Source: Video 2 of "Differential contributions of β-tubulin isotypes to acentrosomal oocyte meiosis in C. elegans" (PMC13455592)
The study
C. elegans oocytes build meiotic spindles without centrosomes, from microtubules containing two β-tubulin isotypes, TBB-1 and TBB-2. The authors use strains edited to make only one isotype and compare their spindles with controls, by immunofluorescence and live imaging.

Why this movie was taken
It is one of three FRAP (fluorescence recovery after photobleaching) movies, for control, TBB-2-only and TBB-1-only oocytes; this is TBB-2-only, where both β-tubulin genes code for TBB-2. An unarrested metaphase I spindle is filmed in utero in an immobilised adult worm at a spinning disk confocal. Green is GFP-tagged α-tubulin (GFP::TBA-2), marking microtubules; chromosomes are not shown. Three frames are taken, then a laser bleaches an elliptical region at the spindle centre (midzone). Single panel, one frame per second; the printed clock (min:sec) runs from 00:00 to 01:04, starting before the bleach. Scale bar 5 µm.

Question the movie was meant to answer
How does GFP-tubulin fluorescence in the bleached midzone behave over time after bleaching in a spindle made with only TBB-2?

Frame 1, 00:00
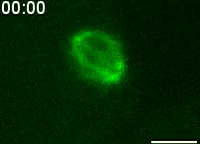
The oocyte has assembled a compact, roughly 7 µm long bipolar meiotic spindle, and GFP::TBA-2 incorporated into its microtubules outlines the whole structure before any bleaching. With no centrosomes to organise them, C. elegans oocyte microtubules are known to form around chromatin, get bundled by motors and crosslinkers, and be focused into two poles. Here the densest polymer lies at opposite ends of the oval, which fits two poles, one holding more signal than the other, perhaps because the spindle is tilted in the focal plane. Microtubule bundles run along the sides between them, and the dim pockets inside are probably where bivalents exclude microtubules, though chromosomes are unlabelled. The faint haze in the surrounding cytoplasm is consistent with a pool of soluble tubulin dimers.

Every β-tubulin in this lattice should be TBB-2, so the spindle's form shows that this isotype alone can support a bipolar structure. A still image cannot say how fast its subunits exchange. Bleaching the midzone will test that: GFP-tubulin should return mainly as microtubules depolymerise and regrow from unbleached dimers. Unbleached polymer sliding in from the poles is a less likely source, because in control metaphase I spindles microtubules move the other way, toward the poles, at about 8.5 µm/min (PMC8225387). Slow return would mean long-lived microtubules, and fast return rapid turnover.

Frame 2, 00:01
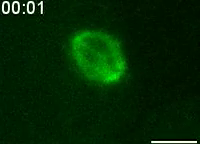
The spindle holds its metaphase form over this second: GFP::TBA-2 still outlines the same oval, with the densest polymer at the same two opposite ends and the same end carrying more signal. The midzone has not yet been bleached, so this is a second baseline reading. The dim pockets inside look a little shallower and the bundles along the sides less crisp, but a slight focus shift or noise would explain that better than microtubules reorganising.

A constant outline does not mean a static lattice. In metaphase spindles generally, tubulin loss and addition roughly balance, so shape and polymer mass persist while dimers come and go. Here any such exchange would be invisible, because labelled tubulin replaces labelled tubulin. The persistence of the brighter end suggests a real difference in polymer density or a stable tilt rather than a momentary fluctuation.

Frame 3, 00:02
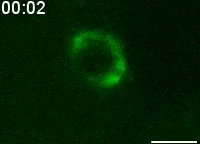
The laser has now bleached GFP::TBA-2 in the spindle centre, and the midzone has lost nearly all its signal within this one-second interval. The bleach also reaches through one lateral side of the spindle, while both polar regions and the opposite side bundles keep their label, though somewhat dimmed, probably by stray laser light. The surviving arc follows the earlier outline, so the spindle has not collapsed. Bleaching destroys fluorophores, not tubulin, so the midzone microtubules are probably still there, now unlabelled and still bearing load between the poles.

The centre has fallen to about the level of the cytoplasmic haze. Bleached soluble dimers should be replaced by diffusion within about a second, so the signal lost here was mostly polymer-bound. Recovery beyond this haze will therefore need new labelled dimers built into the lattice, or labelled polymer moving in from the flanks. This frame is effectively the zero point for that recovery.

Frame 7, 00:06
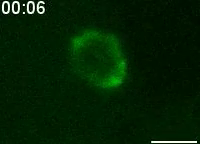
The spindle has begun replacing its bleached tubulin within four seconds. The midzone lifts gradually from near-cytoplasmic level to a weak, diffuse GFP::TBA-2 signal, about a quarter of its pre-bleach value across the bleached area, and the side the laser erased starts to show a faint edge again, partly closing the open arc. Some of the earliest rise could be soluble dimers diffusing back, but signal along the former spindle edge suggests labelled tubulin is entering polymer. The return is spread out and neither pole's bright mass advances inward, so dimer exchange by depolymerisation and regrowth is the likely source. In control spindles metaphase microtubules move poleward, away from the midzone (PMC8225387), so inward sliding would be unexpected.

The spared regions fade by about a tenth, including the unbleached side toward the dimmer pole. Turnover would do this as labelled subunits leave, and poleward transport would do it by carrying bleached polymer outward. Imaging bleach probably adds little, because the cytoplasmic haze stays level; slight refocusing is possible. The overall outline persists, so TBB-2-only microtubules appear to exchange subunits while the spindle holds its form. In control oocytes, meiotic microtubules also turn over within seconds (PMC8225387).

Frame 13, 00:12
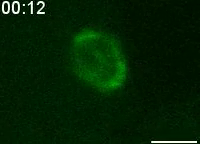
Ten seconds after the bleach, the spindle is rebuilding labelled polymer through its midzone, and the GFP::TBA-2 that returns is now taking on structure. The lateral side erased by the laser fills in steadily until the outline is nearly closed, and a faint streak emerges inside, running roughly pole to pole with dimmer pockets beside it. Soluble dimers would give only an even haze, so this pattern points to tubulin incorporated into microtubules, probably bundles running between bivalents, which are unlabelled here.

The return is led by the centre, while the darkest zone moves off-centre, to about 1.3 µm toward the dimmer pole. Recovery that starts in the middle is the opposite of what polymer sliding in from the poles would give. It fits new labelled polymer forming near the midzone while bleached polymer is carried poleward, the direction known from control spindles (PMC8225387), although uneven turnover along the spindle could also shift the darkest zone. Meanwhile the brighter pole loses nearly a fifth of its signal, as expected if bleached polymer arrives and labelled subunits leave; the steady cytoplasmic haze argues against much imaging bleach. The bleached area is still only at about half of its starting signal, so TBB-2-only microtubules have exchanged only part of their bleached tubulin.

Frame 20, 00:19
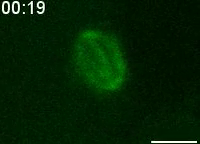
Seventeen seconds after the bleach, the TBB-2-only spindle has replaced enough midzone tubulin that its central streak matches the intact side. GFP::TBA-2 rises to about 60% of its pre-bleach level across the bleached area, and the faint streak has become long bundles running pole to pole, separated by a narrow dark lane that probably marks where bivalents lie. These bundles show that much of the returned label is polymer spanning the bleached zone.

Over the same seconds the brighter pole fades further and the other cap flares briefly, then falls back, while the intact side stops losing signal and begins to regain it. A dim zone persists between the refilled centre and the dimmer pole, now about 1.6 µm from the middle, and a dim shoulder has appeared on the way to the other pole. Two dim zones flanking a refilled centre are what bleached polymer leaving toward both poles would produce, so the fading caps probably reflect its arrival, although slower exchange near the poles could look similar. Turnover in the midzone remains the best source of the returning label. The spindle axis also turns by several degrees, and the dimmer pole's cap becomes more compact; rotation or tilt could sharpen the bundles too. Bipolarity persists throughout the exchange.

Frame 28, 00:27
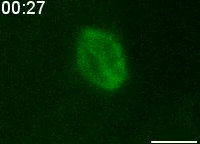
By 25 seconds after the bleach, the TBB-2-only spindle has rebuilt a labelled microtubule array across its whole width, and midzone recovery has nearly stopped. GFP::TBA-2 gains only a few per cent in the bleached area over these eight seconds, levelling at about two thirds of its starting value, but the side erased by the laser becomes a continuous, defined edge, and a broad bundle runs through the centre toward one pole with dim pockets on either side. The regions the laser spared, which had been fading, now regain label. The opposite polar cap stands out less mainly because the spindle around it brightens. Since the spindle as a whole gains signal, the label is coming from unbleached dimers in the cytoplasm and is not merely redistributed within the spindle.

Slowing is expected as the bleached polymer that remains to be exchanged runs down; whether a stable fraction persists needs later frames and bleach-corrected intensities. The dark lane beside the intact side stays in place, and a second lane is opening on the other side of the central bundle, so both could hold bivalents. The dim zone near the opposite pole fills in by about 00:26 without moving back, after which no bleached zone is distinct enough to follow. The spindle stays bipolar at nearly constant length, still consistent with metaphase.

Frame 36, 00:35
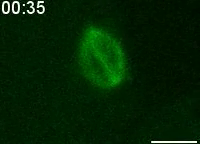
By 33 seconds after the bleach, the TBB-2-only spindle has labelled microtubules running continuously from pole to pole through the zone the laser erased. The broad central band seen at 00:27 narrows over several seconds into a thin bundle that reaches both poles, so its bleached polymer has been substantially replaced with labelled tubulin. GFP::TBA-2 no longer rises in the bleached area as a whole; the gains are now at the poles and in the central bundle, which suggests midzone exchange is near a plateau.

Both poles brighten by about a fifth and look tighter, after losing signal earlier. If midzone polymer moves poleward, the poles would first receive bleached and later labelled microtubules, so this late gain fits. Real focusing by crosslinkers and motors could add to it, but the spindle also looks slightly narrower and the laser-erased flank weakens as bundle and poles sharpen, which points at least partly to a small tilt or focus change.

The dim pocket on one side of the bundle persists through most of the interval, and its partner beside the intact side deepens more gradually. Such lasting pockets are reasonable candidates for bivalents, though without a chromosome marker this remains a guess. The spindle shows no anaphase-like shortening or loss of its poles.

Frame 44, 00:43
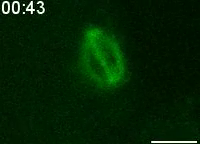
By 41 seconds after the bleach, the TBB-2-only spindle holds a metaphase-like organisation in which a thick, continuous bundle joins both poles through the zone the laser erased. Its GFP::TBA-2 signal now slightly exceeds that of the intact side and clearly exceeds that of the laser-erased side, so labelled tubulin has replaced much of the bleached polymer there. The bundle strengthens gradually along with the pole that had been dimmer, which has now caught up with its partner. Because total spindle signal does not rise, this looks more like rearrangement or a small focus change than renewed fast recovery, and is compatible with a plateau.

The pockets beside the bundle stay in place over several seconds and deepen, one earlier than the other. This strengthens the case that they are bivalents; in C. elegans oocytes, lateral microtubule bundles are known to run alongside these chromosomes (PMC4481507). The laser-erased flank fades as the pockets sharpen, which a slight rotation or tilt would explain without local depolymerisation. Pole-to-pole length barely changes, so the spindle gives no sign of anaphase onset.

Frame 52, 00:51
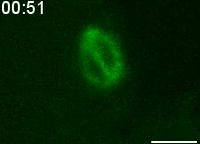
The TBB-2-only spindle appears to have reached a near-steady label distribution by 49 seconds after the bleach. GFP::TBA-2 in the central bundle stays comparable to that in the intact side, with no clear further rise. A plateau does not mean exchange has stopped: once bleached dimers have left the lattice and mixed into the cytoplasmic pool, continued turnover no longer changes the signal. The bleached area levels at roughly 60 to 65% of its starting signal. The oocyte's pool of soluble dimers is probably too large for released bleached dimers to explain that gap, but the spindle's changed tilt and focus, loss of label from the pool or a slowly exchanging microtubule fraction could each contribute, and this movie cannot separate them.

The flank that had faded by 00:43 gradually regains a continuous edge, supporting the earlier reading of tilt or rotation rather than local depolymerisation. The pole that was brighter at the start becomes more diffuse and loses about a tenth of its signal, while the other holds its level and is now the brighter of the two. The two pockets persist either side of the bundle, as expected if they hold bivalents. Spindle length barely changes, so there is still no sign of anaphase onset.

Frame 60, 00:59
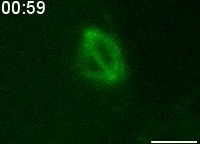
The TBB-2-only spindle keeps its plateau 57 seconds after the bleach while its microtubule array changes shape. The central bundle still joins both poles at roughly the brightness of the intact side and gains no GFP::TBA-2, so labelled tubulin is no longer accumulating in the midzone.

The rearrangement starts within about three seconds and then largely persists: the flank beside one pocket fades again, and a strand reaches sideways from one pole beneath that pocket, making the oval more angular. The brighter pole, which was the dimmer one at the start, peaks near 00:55 and then eases back, while its partner barely changes, so pole focusing is at most brief. Motors gathering microtubule ends could contribute, but the flank has faded and returned before, so spindle rotation or tilt is at least as likely.

Both pockets stay beside the bundle, still fitting bivalents. The spindle looks slightly shorter, by only a few per cent; C. elegans meiotic spindles are known to shorten before anaphase, but tilt could account for so small a change, and nothing here shows anaphase onset.

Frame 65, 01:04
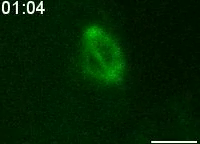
The TBB-2-only spindle ends the movie, 62 seconds after the bleach, still bipolar and at its plateau: GFP::TBA-2 gains nothing further in the midzone, which stays at about 60% of its starting signal, and the central bundle stays in place, although thinner and less clearly joined to the poles. The sideways strand softens over a few seconds as the pocket above it turns hazy, then that flank regains a faint, rounded edge and the oval shape returns. A flank that fades and reappears this often points to rotation or tilt rather than local microtubule loss and regrowth.

The slight shortening noted at 00:59 does not continue, so it was probably tilt, and the spindle never visibly enters anaphase.

Midzone recovery reached half of its final extent about 5 to 8 seconds after the bleach and was nearly complete by 20 to 25 seconds, so TBB-2 alone supports microtubules that exchange tubulin rapidly while the spindle keeps its architecture. That is near the roughly 5 second half-time reported for control metaphase I spindle centres (PMC8225387). Whether the rate differs from control or TBB-1-only spindles needs corrected curves from many oocytes.

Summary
The oocyte's acentrosomal spindle keeps its bipolar form while its microtubules continually gain and lose tubulin dimers. At 00:00–00:01, GFP::TBA-2 outlines a roughly 7 µm oval with dense polymer at two poles. By 00:02 the laser has erased label from the midzone and one flank, but probably not the microtubules themselves. Weak, diffuse signal returns by 00:06, and streaks and an almost closed outline by 00:12, so labelled dimers are entering polymer. The centre refills first, while the dimmest zone shifts toward one pole and a dim shoulder appears toward the other. By 00:19 long bundles cross the bleached zone and match the intact side. Midzone gain nearly stops by 00:27, and the poles, which had faded, brighten again by 00:35. From then a central bundle joins the poles between two dim pockets, probably bivalents, and the midzone level stays near steady to 01:04. Later changes in flanks and poles are at least partly tilt or focus. Recovery led from the centre favours dimer exchange in the midzone over polymer sliding in from the poles. The spindle shows no sign of anaphase onset.

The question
The movie largely answers it for one spindle. Signal in the bleached area falls to about 12% of its starting value at 00:02, near cytoplasmic level at its centre. It reaches about a quarter by 00:06, nearly half by 00:12 and about 60% by 00:19, then levels near 65% from about 00:23 and ends near 60%. Half of the recovery comes within about 5–8 seconds of the bleach, so turnover is rapid. The missing third need not be stable polymer, because the spindle also tilts and total spindle signal recovers only to about 70%. Measured in the same way, the single control movie has a similar half-time (about 8 seconds) but recovers almost fully, while the single TBB-1-only movie recovers more slowly (about 11–15 seconds). One spindle per strain cannot establish an isotype difference; that requires corrected curves from many oocytes.

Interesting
First, the poles lose label while the midzone recovers, then regain it (about 00:06–00:35), and the dimmest zone moves roughly 1 µm toward one pole between 00:06 and 00:16. Poleward flux would do this by delivering first bleached and then newly labelled polymer; it is known at about 8.5 µm/min in control spindles (PMC8225387), and the control movie shows a similar pattern. I am moderately confident, since uneven turnover or tilt could mimic it. A narrow photoconverted stripe followed with a chromosome marker would test it.

Second, the spindle axis turns by perhaps 20–25° between 00:00 and 00:43, and the outline narrows. The spindle could be turning within the oocyte, or the worm could be moving. The turn is fairly clear, its cause uncertain. Z-stacks with cortex and chromosome markers would distinguish these, and dynein depletion would test for motor-driven rotation.

Third, the more strongly labelled pole at 00:00 is not the brighter one at 01:04; the two match at about 00:43. Polymer may shift between poles, or partial bleaching and tilt may reverse the contrast. My confidence in a biological cause is low. Volumetric imaging of unbleached spindles with a pole marker would test it.

